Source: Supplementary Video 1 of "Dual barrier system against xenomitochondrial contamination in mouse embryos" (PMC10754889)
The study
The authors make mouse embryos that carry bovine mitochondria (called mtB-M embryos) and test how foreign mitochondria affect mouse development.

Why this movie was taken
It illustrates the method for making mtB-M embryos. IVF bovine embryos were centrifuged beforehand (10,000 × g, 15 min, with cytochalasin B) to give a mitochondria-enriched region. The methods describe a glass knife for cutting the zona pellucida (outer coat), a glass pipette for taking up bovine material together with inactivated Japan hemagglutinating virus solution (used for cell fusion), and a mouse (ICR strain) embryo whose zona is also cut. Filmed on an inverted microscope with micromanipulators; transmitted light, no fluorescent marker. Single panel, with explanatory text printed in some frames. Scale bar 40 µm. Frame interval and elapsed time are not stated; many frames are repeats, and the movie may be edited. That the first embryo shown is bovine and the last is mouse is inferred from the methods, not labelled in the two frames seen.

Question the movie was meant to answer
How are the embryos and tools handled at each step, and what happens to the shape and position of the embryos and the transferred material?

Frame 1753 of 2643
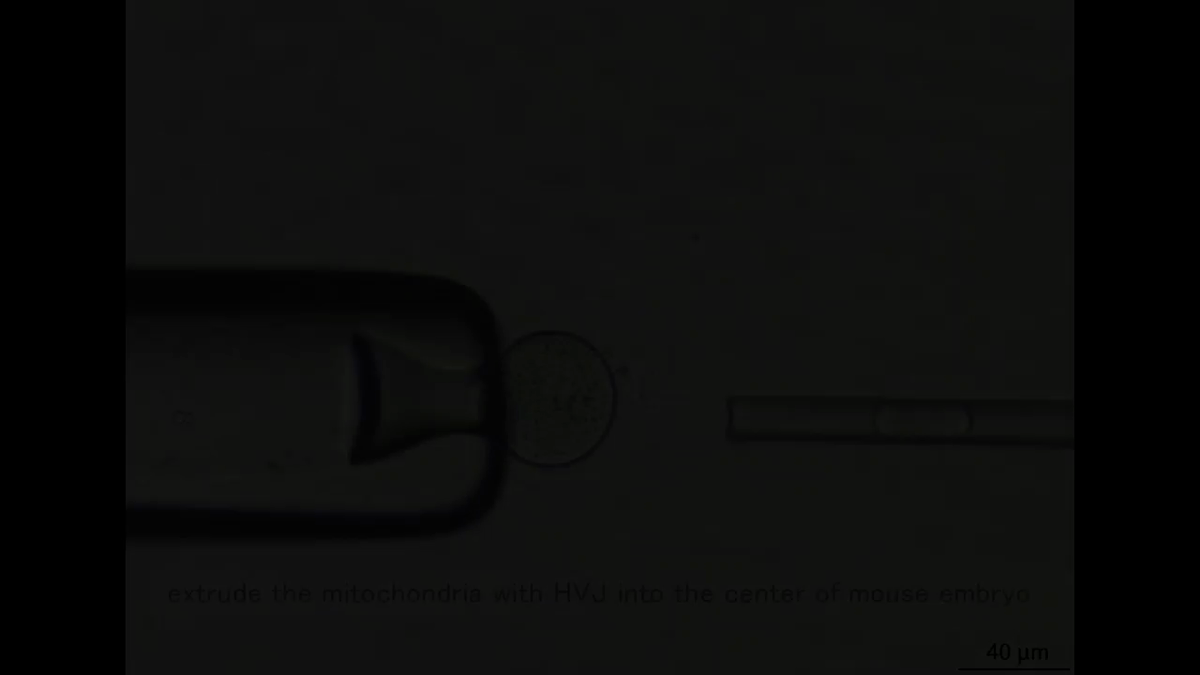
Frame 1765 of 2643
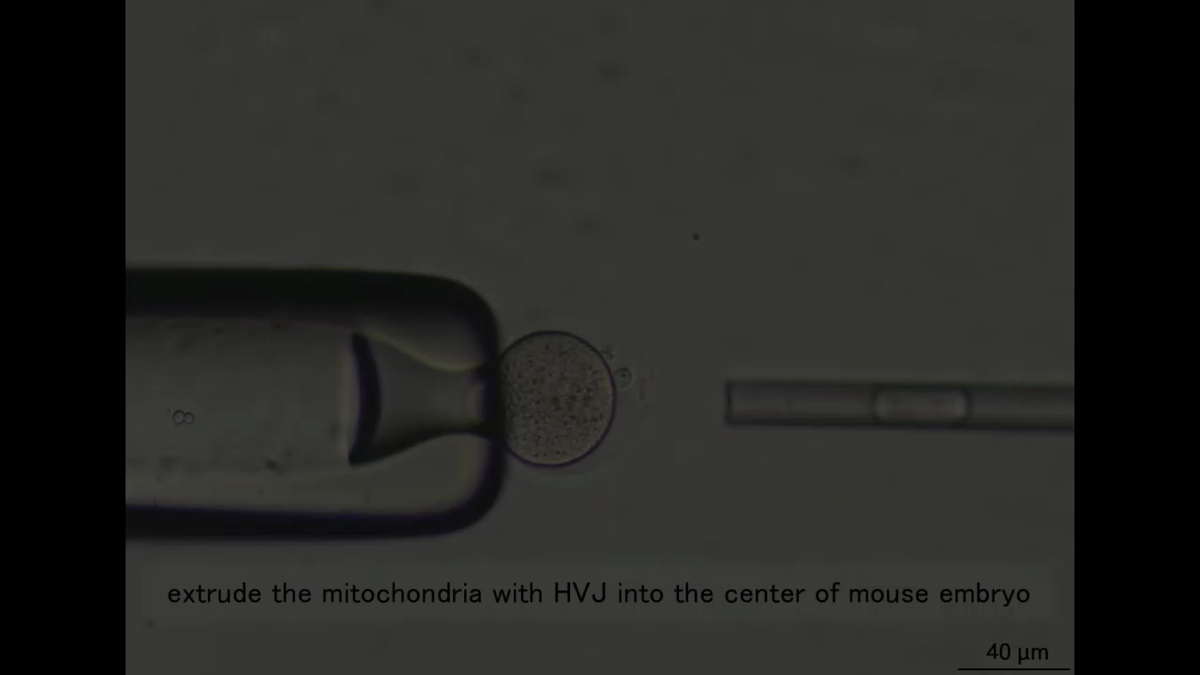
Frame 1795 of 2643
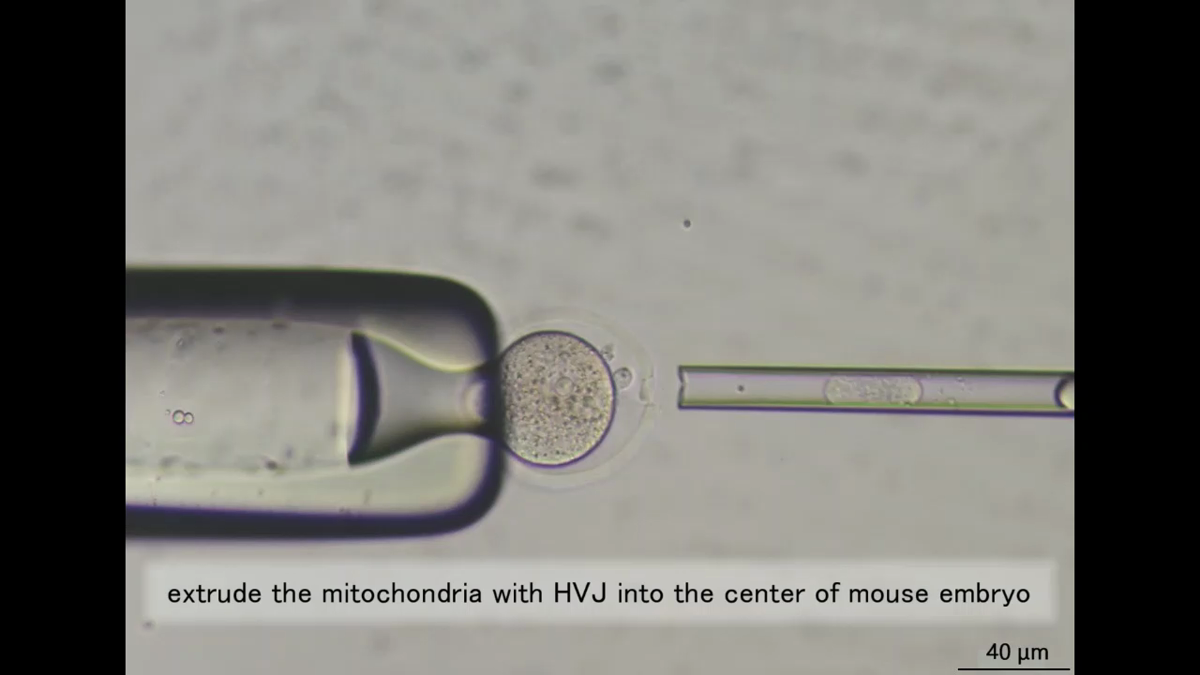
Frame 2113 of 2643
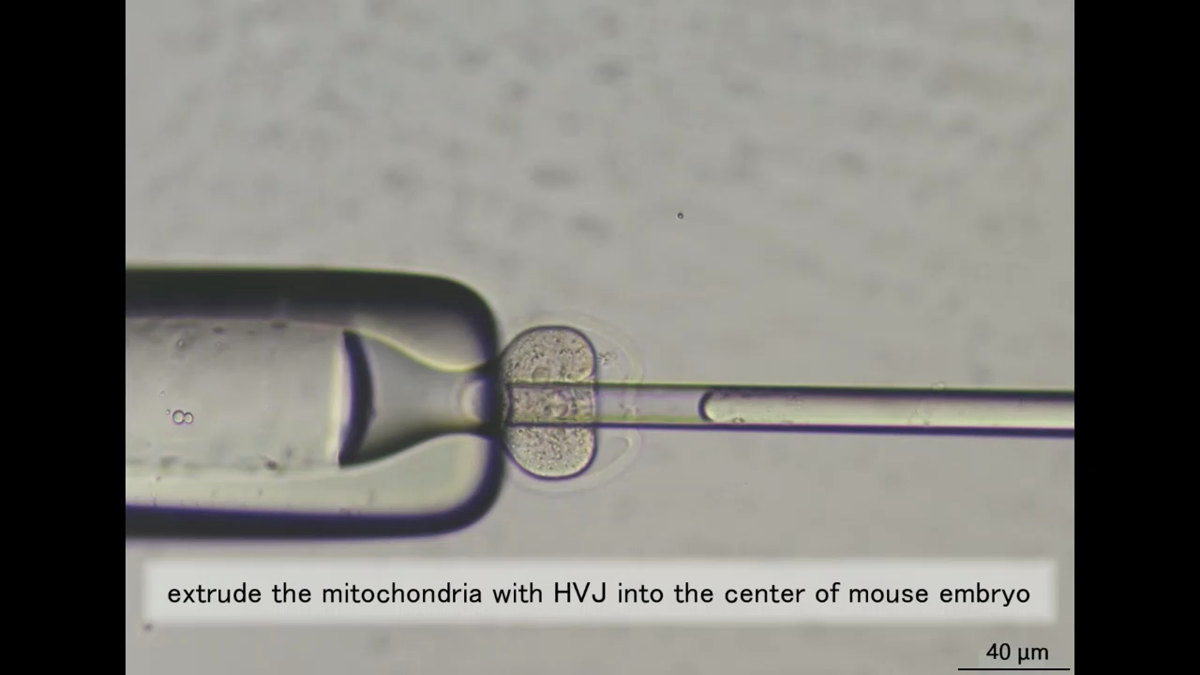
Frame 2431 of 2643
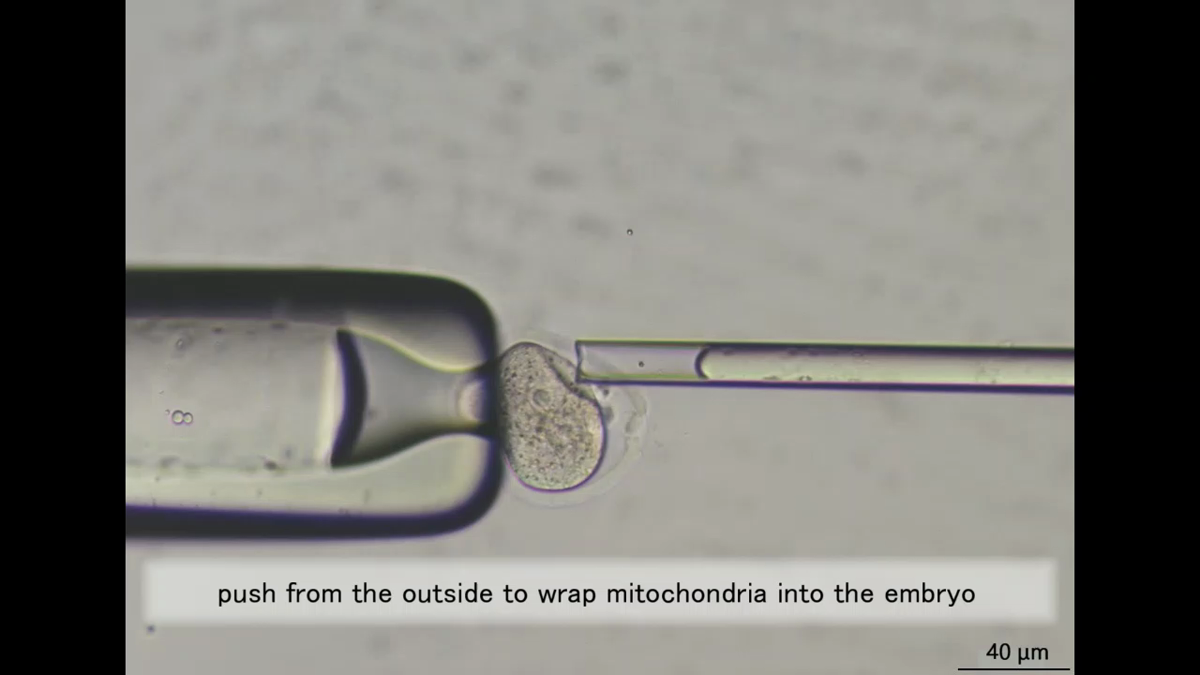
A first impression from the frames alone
Release seems to occur at the far side of the mouse cell, not at its centre, and leaves a brief seam. Seen: the label asks for the centre, but the tip lies close to the holding-pipette side of the cell at 2000-2218, while the piece leaves. After withdrawal (2290) a transverse crease and a granular profile remain near the former track. Inference: the membrane may be invaginated almost across the whole cell, giving a long two-membrane contact for HVJ. In one focal plane, the pipette could instead lie over or under a flattened cell, so that the piece is left against its surface. These would give very different fusion geometries.

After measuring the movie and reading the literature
Cow piece released deep in mouse egg
In the one transfer filmed, the pipette reaches almost to the far side of the mouse egg before the cow cytoplasm comes out, and a rounded body and a faint track are briefly seen there afterwards; whether the egg membrane was folded inward, pressed from above or below, or pierced is not settled.

The test that would settle the mechanism, optical sections with a membrane dye, does not exist for this movie, and one substitute that I ran gave no support: granules under the pipette lose their pattern no more than granules beside it. The mechanism below is therefore an inference from one filmed transfer.

The observation itself is sound. The movie shows bovine cytoplasm being put into a mouse zygote, with a caption that says 'into the center'. In the 1 of 1 transfer filmed, the tip moves from the near margin at x about 593 to 505-510, with the far margin near 500 (far margin by eye). In projection it is about 85% across when the piece arrives and about 94% when the last part leaves. The piece comes out at about frames 2081-2170, a shorter interval than the first reader gave, and no splice interrupts it.

After withdrawal a rounded granular body with a dark curved edge lies in the far half, of about the size expected for the piece. A blind search scores it above all 13 distinct pre-insertion frames in 3 of 3 later frames, but narrowly, and under another search box one earlier frame scored higher. The seam also stands out only narrowly. Both are hard to recognise once the egg is pushed from outside; fading is not evidence of fusion.

The likeliest cause, about 55%, is a deep pocket pushed into the egg membrane. The margin dents at the pipette corners, a pronucleus-like body is stretched and moved aside, pipette and margin share focus, and a gap opens ahead of the retreating tip. Against a simple central pocket, a vacuole remains visible and still through the pipette. A pipette partly above or below the egg, a deep groove, or a silent puncture remain possible. The long two-membrane contact proposed for HVJ is not seen.

The source says the piece was 'wrapped' in the embryo and cites this movie, so enclosure is its stated aim; depth, body and seam are not discussed. One picture that might show the final position, Fig S3, could not be displayed. The nearest paper, from 2015, describes insertion into the perivitelline space and a local fusion region; other HVJ transfers also place pieces under the zona. What remains new is a procedural detail in one egg, with no repeat in the other movie and no measured outcome.

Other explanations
1. Pipette above or below a flattened egg, or in a deep surface groove (about 0.28). For: vacuole and near margin visible through the pipette; texture no more altered under the pipette than beside it. Against: dented corners, pronucleus-like body pushed aside, shared focus, gap and arc at the tip.
2. Membrane pierced, piece injected into cytoplasm (about 0.17). For: very deep tip; puncture need not be visible. Against: large blunt pipette, no visible lysis to 2586, and a method that relies on HVJ fusion and 'wrapping'.
3. For the body only: chance granules or a mouse vacuole (about 0.2). For: narrow detector gap, and one stronger pre-insertion score at 1871, probably tip contact. Against: continuous outline, right place and size.
4. Caption used loosely: 'center' may just mean deep inside. Likely, and compatible with the best explanation.
5. Splice or frozen frames in the exit interval: rejected, motion is continuous.

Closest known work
Nearest: PMC4586891 (opened in part; same method, cited by the source): bovine piece plus HVJ inserted into the mouse perivitelline space, fusion checked after 30-60 min, labelled mitochondria first 'restricted to a plausible fusion region'. Same: species, HVJ, cut zona. Left as new: in 1 of 1 filmed transfer the tip reaches about 93% of the way across the egg outline before release is complete.
PMC10553349 (opened): HVJ-E karyoplast in the perivitelline space 'pressed tightly in contact with the oolemma'; forced contact, no deep pocket described in the passages read.
PMC8395835 (opened): mouse cytoplast with HVJ-E into the perivitelline space.
PMC7617940 (opened): human pronuclear transfer with HVJ-E under the zona.
PMC6100900 (opened): HVJ-E cloning in mice; passages returned did not describe a deep pocket.
PMC9659053 (abstract only): oocyte membrane extensibility in piezo-ICSI. Inward stretching of the oolemma ahead of a pipette is established knowledge.

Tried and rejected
Granule-texture persistence test: no discrimination. Pronucleus tracking with an early template fails after deformation (about 0.4); the 2241 template scores only 0.5-0.6 at 1991-2091. Arc and seam detectors separate before from after only narrowly and cannot be used after 2301. Wall sharpness is noisy at 1941 (5.8) and meaningless after withdrawal. Micrometres not used: the bar measures about 112 px (border subtracted), making the egg about 48 µm tall, below the usual 70-80 µm (established knowledge). Supplementary Video 2 offers neither repeat nor control.

